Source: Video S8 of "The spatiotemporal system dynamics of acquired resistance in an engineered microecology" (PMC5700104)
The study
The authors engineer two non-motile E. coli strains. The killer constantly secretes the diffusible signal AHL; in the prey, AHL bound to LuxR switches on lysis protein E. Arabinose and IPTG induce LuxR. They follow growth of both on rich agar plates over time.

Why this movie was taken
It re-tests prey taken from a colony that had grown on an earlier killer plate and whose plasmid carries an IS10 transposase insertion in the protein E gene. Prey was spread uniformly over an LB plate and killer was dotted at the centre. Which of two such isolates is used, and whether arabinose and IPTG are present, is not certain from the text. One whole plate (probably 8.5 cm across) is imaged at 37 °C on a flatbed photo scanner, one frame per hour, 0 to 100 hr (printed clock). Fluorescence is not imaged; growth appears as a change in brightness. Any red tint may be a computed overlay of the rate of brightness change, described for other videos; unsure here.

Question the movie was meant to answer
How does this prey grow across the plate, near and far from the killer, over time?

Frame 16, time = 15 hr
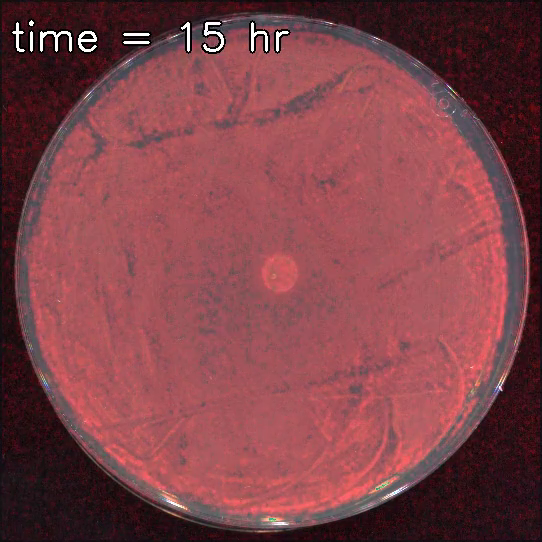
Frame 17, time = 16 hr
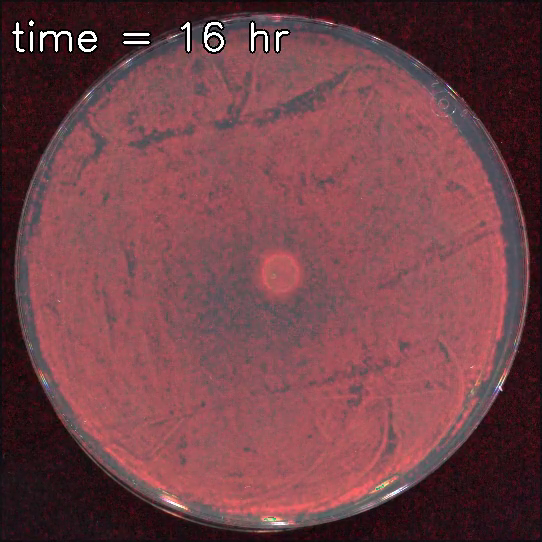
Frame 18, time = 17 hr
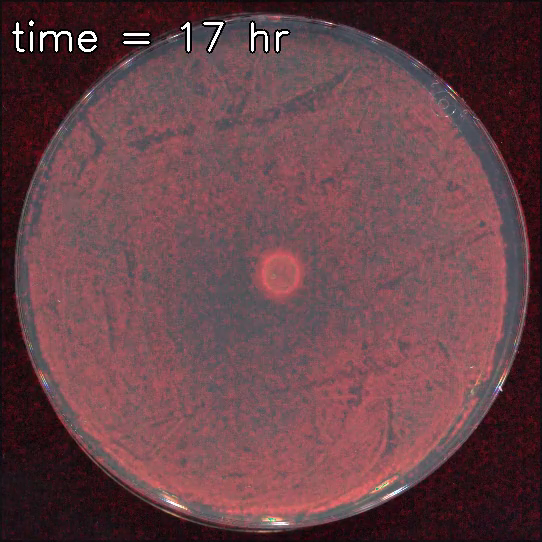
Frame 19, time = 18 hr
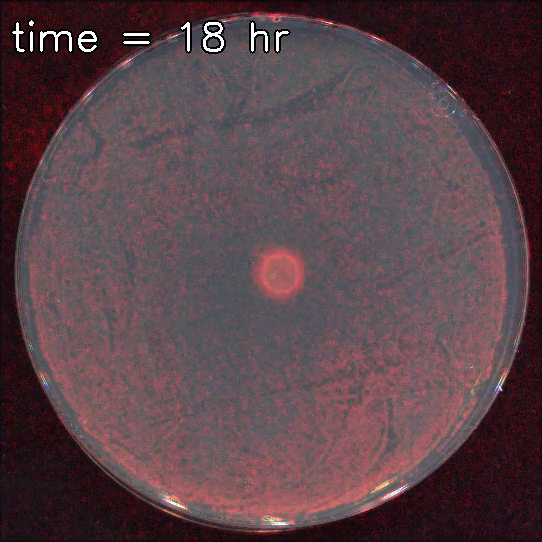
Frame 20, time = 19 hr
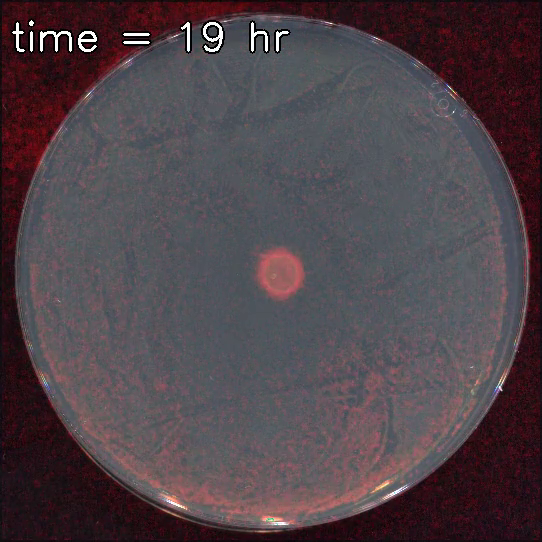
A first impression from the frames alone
Prey bordering the killer gains extra density after the surrounding prey has stalled. Seen in frames: from about 15-16 hr a soft ring of brightening surrounds the killer disc, is strongest at 17-18 hr, and tightens and fades by about 21 hr, while prey just beyond it has dulled. My notes measured slightly higher final density within about 2 mm of the edge. The disc was already clear at 8-14 hr without such a fringe, which argues against simple optical bloom. The circuit was designed to give the opposite result, fewer prey next to the killer. Inference: bordering prey may use killer by-products or leaked material, or a factor in the dotted drop may have helped it. Alternatively, the killer's own edge cells may have spread as a thin film. The first reading would mean that, once lysis is disabled, the killer locally benefits its former victim.

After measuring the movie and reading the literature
Resistant prey brightens beside its killer colony
On all three resistant-prey plates examined, the lawn beside the 'killer' colony gains extra brightness from about 17-20 hours; on the two without inducers this spreads outward across the lawn, on the one with inducers it stays within about 2 mm, and its cause is untested.

What cannot be tested comes first. No movie has a killer-free resistant lawn, a blank dot, labelled cells or pH. Video S5, with killer-free original prey, was not opened. Cause and 'benefit' are therefore untested.

This plate carries prey whose lysis gene is broken by an IS10 insertion (PreyR2), spread around a central killer dot with arabinose and IPTG. The paper reports 'no apparent effect' of the killer on such prey.

The pixels show an effect. The red tint is a rate overlay, so I measured green, which it barely touches in the fringe. From about 15 to 20 h the lawn bordering the killer gains extra brightness in 8 of 8 sectors; excess at r=21 px rises from 1.3 to 6.4 levels and vanishes by about 39 px, 2-2.5 mm past the edge. None of 300 random positions matches it. It does not fade; only its rate does. Against a simple reading, the blue fringe is narrower at first, and S8 has no separate second growth peak: bordering prey keeps gaining while the rest slows.

Blur is not enough: S1's killer, nearly alone and three times brighter, has a halo less than half as strong. Killer spread is too slow, about 0.03 mm/h in S1, and S8's edge hardly moves. Killer cells in the innermost few pixels remain possible.

Brightening beside the killer occurs on 3 of 3 resistant plates. In the two without inducers, S7 (same isolate) and S6 (the other), it begins at 17-20 h and a front crosses the lawn at about 1.5-1.7 mm/h without slowing, though an independent sector search recovers it at r 110-130 in only half the sectors. Table S1 lists these plates as 'No' wave. Original prey shows no such gain in 2 of 2 movies; S4 has a dip and later a dimming wave.

My reading, inferred, is that the killer dot triggers extra gain in non-lysing prey, relayed by the lawn without inducers and confined with them. Shared hour and isolate are the only links between S8 and the fronts. Relief from sugar-driven acid arrest is a candidate: plates hold 0.2% glucose, and arrest with collective recovery is known in liquid culture. Any dense dot of E. coli might do the same, and killer-free prey also develops late waves of unknown sign.

What is left as new is the plate-scale event: 3 of 3 for the local gain, 2 of 3 for the front, and a single plate for the confined form.

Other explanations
1) Scanner bloom or video blur (7% as sole cause). For: at late times fringe/disc is a steady 0.35-0.4, and at 8-10 h, with weak signal, it was already 0.21-0.28; part of the late rise may be scatter. Against: it was 0.14-0.18 at 12-14 h and 0.45 at 20 h; S1's disc is three times brighter over its lawn (38 vs 13 levels at 20 h) yet gives 1.8 at edge+4 px and 1.0 at edge+8, against 4.7 and 2.9 in S8.
2) Killer cells spreading as a film (18% as main cause; likely contributes in the first 2-5 px). For: unlabelled band; rim brightens at the same hours; blue excess at 19-20 h stays within about r 23. Against: in S1's nearly empty kill zone the killer advances with a sharp edge at about 0.03 mm/h (19 to 27 px, 8 to 50 h); S8's steepest edge stays at 17-19 px while green reaches about 2 mm in about 5 h; strains are non-motile. Not tested with a label.
3) Material in the dotted drop (10%). Cells were pelleted and resuspended in LB. No clear fringe at 8-14 h. A blank drop was not available.
4) Killer metabolites acting by diffusion alone (20%). Fits S8's decaying reach; does not fit fronts that do not slow in S6/S7.
5) AHL acting on prey LuxR/PluxI (10%). Induced LuxR should strengthen it, yet the induced plate shows less. AHL dot on resistant prey was not available.
6) Relief of ampicillin or chloramphenicol (5%). Both are in the plates; both strains carry both markers.
7) Overlay artefact: excluded for green.

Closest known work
Nearest opened: PMC5700104 (source; text, figures and movies). Same plates; reports waves in sensitive prey read as death and no effect on resistant prey. New: brightening, not dimming, of resistant prey starting at the killer (3 of 3) and travelling outward (2 of 3).
PMC12607569 (opened in passages): E. coli in acid LB arrests and resumes, sooner at higher density, by collective de-acidification. Same: denser cells resume first. Differs: liquid culture, imposed acid, no front.
PMC10232422 (opened in passages): self-acidification arrests growth; excreted metabolites let a complementary species grow and restore pH. Differs: two metabolic types, mixed liquid culture.
PMC6888817 (opened in passages): growing E. coli secrete muropeptides that hasten growth resumption. Differs: liquid, fresh medium, lag time only.
PMC8579308 and PMC5562313 (not opened, abstracts only): cross-feeding within one E. coli colony, not colony to lawn.
Ten searches, over PMC titles and abstracts only, found no report of a colony starting a travelling density gain in an E. coli lawn. Stimulation of neighbours and recovery from acid arrest are known kinds; only the plate-scale spatial event is left as new.

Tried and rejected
Overlay as the source: rejected for green. Bloom scaled from S1's brighter disc: too small by about 7-9 fold. Killer edge expansion: too slow in S1 and nearly fixed in S8. Drift and exposure: negligible in S8; S7's reference corner wanders (12.6-16.5), so its levels are less certain, while S6 is stable and agrees. First front fit failed, locking onto the primary growth peak at large radii; the redone search is radius-ordered, which enforces outward order, and the kymographs show the same fronts without it. The unordered sector search found the front at r 22-80 in all four sectors of S6 and S7, but at r 110-130 in only 2 of 4 sectors of each, the rest returning the 16 h limit. It found no second peak anywhere in S8, so I dropped my claim of a second growth phase there. Not possible now: sign of S5's waves.

